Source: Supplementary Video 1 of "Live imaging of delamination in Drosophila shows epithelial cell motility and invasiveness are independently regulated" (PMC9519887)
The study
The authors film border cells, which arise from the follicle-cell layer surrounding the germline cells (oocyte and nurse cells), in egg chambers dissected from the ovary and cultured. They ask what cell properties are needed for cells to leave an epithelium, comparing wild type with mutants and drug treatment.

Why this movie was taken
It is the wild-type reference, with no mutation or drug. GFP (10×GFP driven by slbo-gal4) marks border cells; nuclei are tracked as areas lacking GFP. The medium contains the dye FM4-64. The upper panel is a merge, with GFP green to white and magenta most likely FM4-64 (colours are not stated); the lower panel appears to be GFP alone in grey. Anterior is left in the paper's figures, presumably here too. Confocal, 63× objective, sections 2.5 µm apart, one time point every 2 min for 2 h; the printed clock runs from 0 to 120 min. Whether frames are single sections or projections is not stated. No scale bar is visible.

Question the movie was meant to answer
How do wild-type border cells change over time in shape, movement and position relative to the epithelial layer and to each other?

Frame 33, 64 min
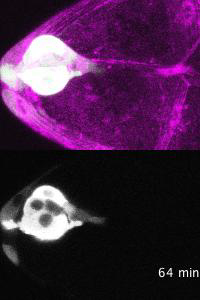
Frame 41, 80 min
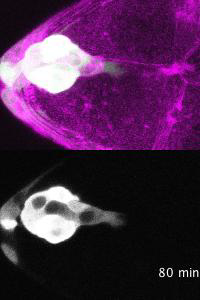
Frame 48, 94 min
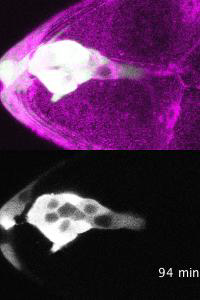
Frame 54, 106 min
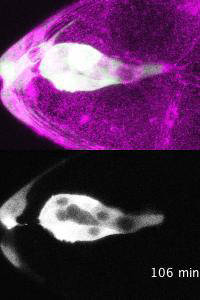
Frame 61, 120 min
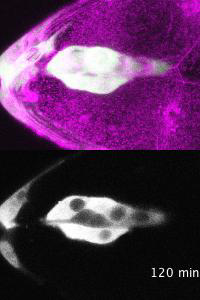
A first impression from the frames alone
A dim strand from the presumed polar cells lines up with the last thread to the epithelium. Seen: from about 112 min a dim strand runs back from the central lens between two bright border cells. It draws the rounded rear into a point and projects slightly beyond it. It lies on nearly the same line as the thin GFP thread and specks still in the gap. Inference: the last mechanical link may run through the polar cells, or along the seam enclosing them, with border-cell GFP marking only its sheath. The outer cells would then be free before the centre. The alternative is a border-cell seam that comes into view as the rear narrows. Known: polar cells are carried inside the cluster and are weakly labelled by slbo-gal4.

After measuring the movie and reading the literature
Dim rear strand points toward the last thread
In one wild-type fly egg chamber, a dim line runs from the central polar cells to the rear of the departing border-cell cluster, roughly in line with the last thread in the gap, but nothing here shows that the polar cells are the last attachment.

The tests that would decide this, a polar-cell membrane label, full stacks and cutting, cannot be run on these data, and the one other movie with a detaching cluster came out against the idea. What follows concerns one wild-type egg chamber.

Border cells leave the anterior tip of the egg chamber as a cluster carrying two polar cells, seen here as a dim central lens. The first reader saw a dim strand running back from the lens, in line with the last GFP thread, and suggested that the polar cells might be attached last.

The strand is real. Of nine flagged frames it is strong in three (116-120 min), faint or patchy in three and not continuous in three. Its core is about 153-197 grey levels between near-saturated border cells. Extended into the gap, it meets the thread or speck within about two pixels in five of six frames with a fit. Against the description, at 116 min the rearmost point is the bright upper border cell, off the strand; the core does not darken steadily toward the lens; and no continuous signal crosses the gap at 118-120 min.

It is probably not a new structure. The lens already has a dim tail toward the anterior edge in the first 20 min. Fig. 2A, apparently another section of the same egg chamber, shows the polar cells tapering into a line between two border cells that reaches the anterior tip. In one fixed wild-type image, Fig. S3A, the E-cadherin-outlined central cells reach close to the anterior rim. A narrow rear end of the polar cells, or the seam continuous with it, explains these. Polar-cell cytoplasm and apposed membranes cannot be told apart here.

The mechanical claim is weaker. The thread is one or two pixels wide yet about as bright as the far thicker lens, and springs from a near-saturated body left at the tip; border-cell-type GFP fits better (inference). In guidance-deficient Video 8 the rear contact is a bright border-cell corner with no strand. The other four movies opened do not detach. Alignment alone says little, since a rear cleft and a last thread share the axis of departure.

The source paper shows the line in Fig. 2A without comment. The nearest other papers opened describe later, apical polar-cell nanotubes and the final step of border-cell detachment. What is new is small: a description and a rough alignment in one egg chamber. A polar-cell tether is untested and unlikely, about 7%.

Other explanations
1. Plain seam between two border cells, polar cells ending inside the cluster (about 25%). For: narrow, shallow in 55 and 57, intermittent, flat core in 61. Against: core 50-90 levels below flanks in 59-61 and joins the lens. Not excluded; flanks are near saturation.
2. Polar cells as the last load-bearing tether (about 7%). For: alignment in 5 of 6 fitted frames; membrane line reaches the anterior node in Fig. 2A3. Against: the thread, 1-2 px wide, is about as bright (peaks about 60-124 in frames 54-58) as the much thicker lens (median about 84-115) and springs from a near-saturated anterior body, which suits border-cell-type GFP better (inference); rearmost point in 59 is a border cell; no demonstrated continuity across the gap in 60-61; in the 1 other detaching movie the rear contact is a bright border-cell corner. Alignment is weak evidence, because a rear cleft and a last thread share the axis of departure.
3. Compression, bleaching or display artefact (about 3%). Against: dips of 50 or more levels over many columns in three frames, and a similar line in Fig. 2A.

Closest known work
Nearest opened: the source itself, PMC9519887 (figures): the same kind of line is visible in Fig. 2A but neither described nor measured. What is left as new is only the description of it late in Video 1 and its rough alignment with the last thread, in one egg chamber. PMC12697985 (opened at passages): polar-cell nanotubes; same cell type and a thin extension, but apical, stages 12-14, for the micropyle. PMC6718686 (opened at passages): Misshapen is needed for the final step of border-cell detachment and for rear contractility; same step, no polar-cell link in the passages read. Not opened, seen only in search lists: PMC6922378, PMC8129793, PMC10693066. Work from memory on Par-1/myosin and basement membrane was not found by search and not tested.

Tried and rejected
Strand fits in frames 54 and 56 pick up lens or nucleus edges; frame 58 fails. Faint continuity across the gap: not upheld in frames 60-61. Gradation of the strand toward the lens as a sign of polar-cell cytoplasm: withdrawn, the core is brightest mid-strand in 60 and flat in 61. Merge panel: looks like a projection, saturated over the cluster. Videos 3, 5, 6, 7: not detaching, so weak controls. Width not used to separate tail from seam because flanks are near saturation. The match of Fig. 2A to this movie is by eye.

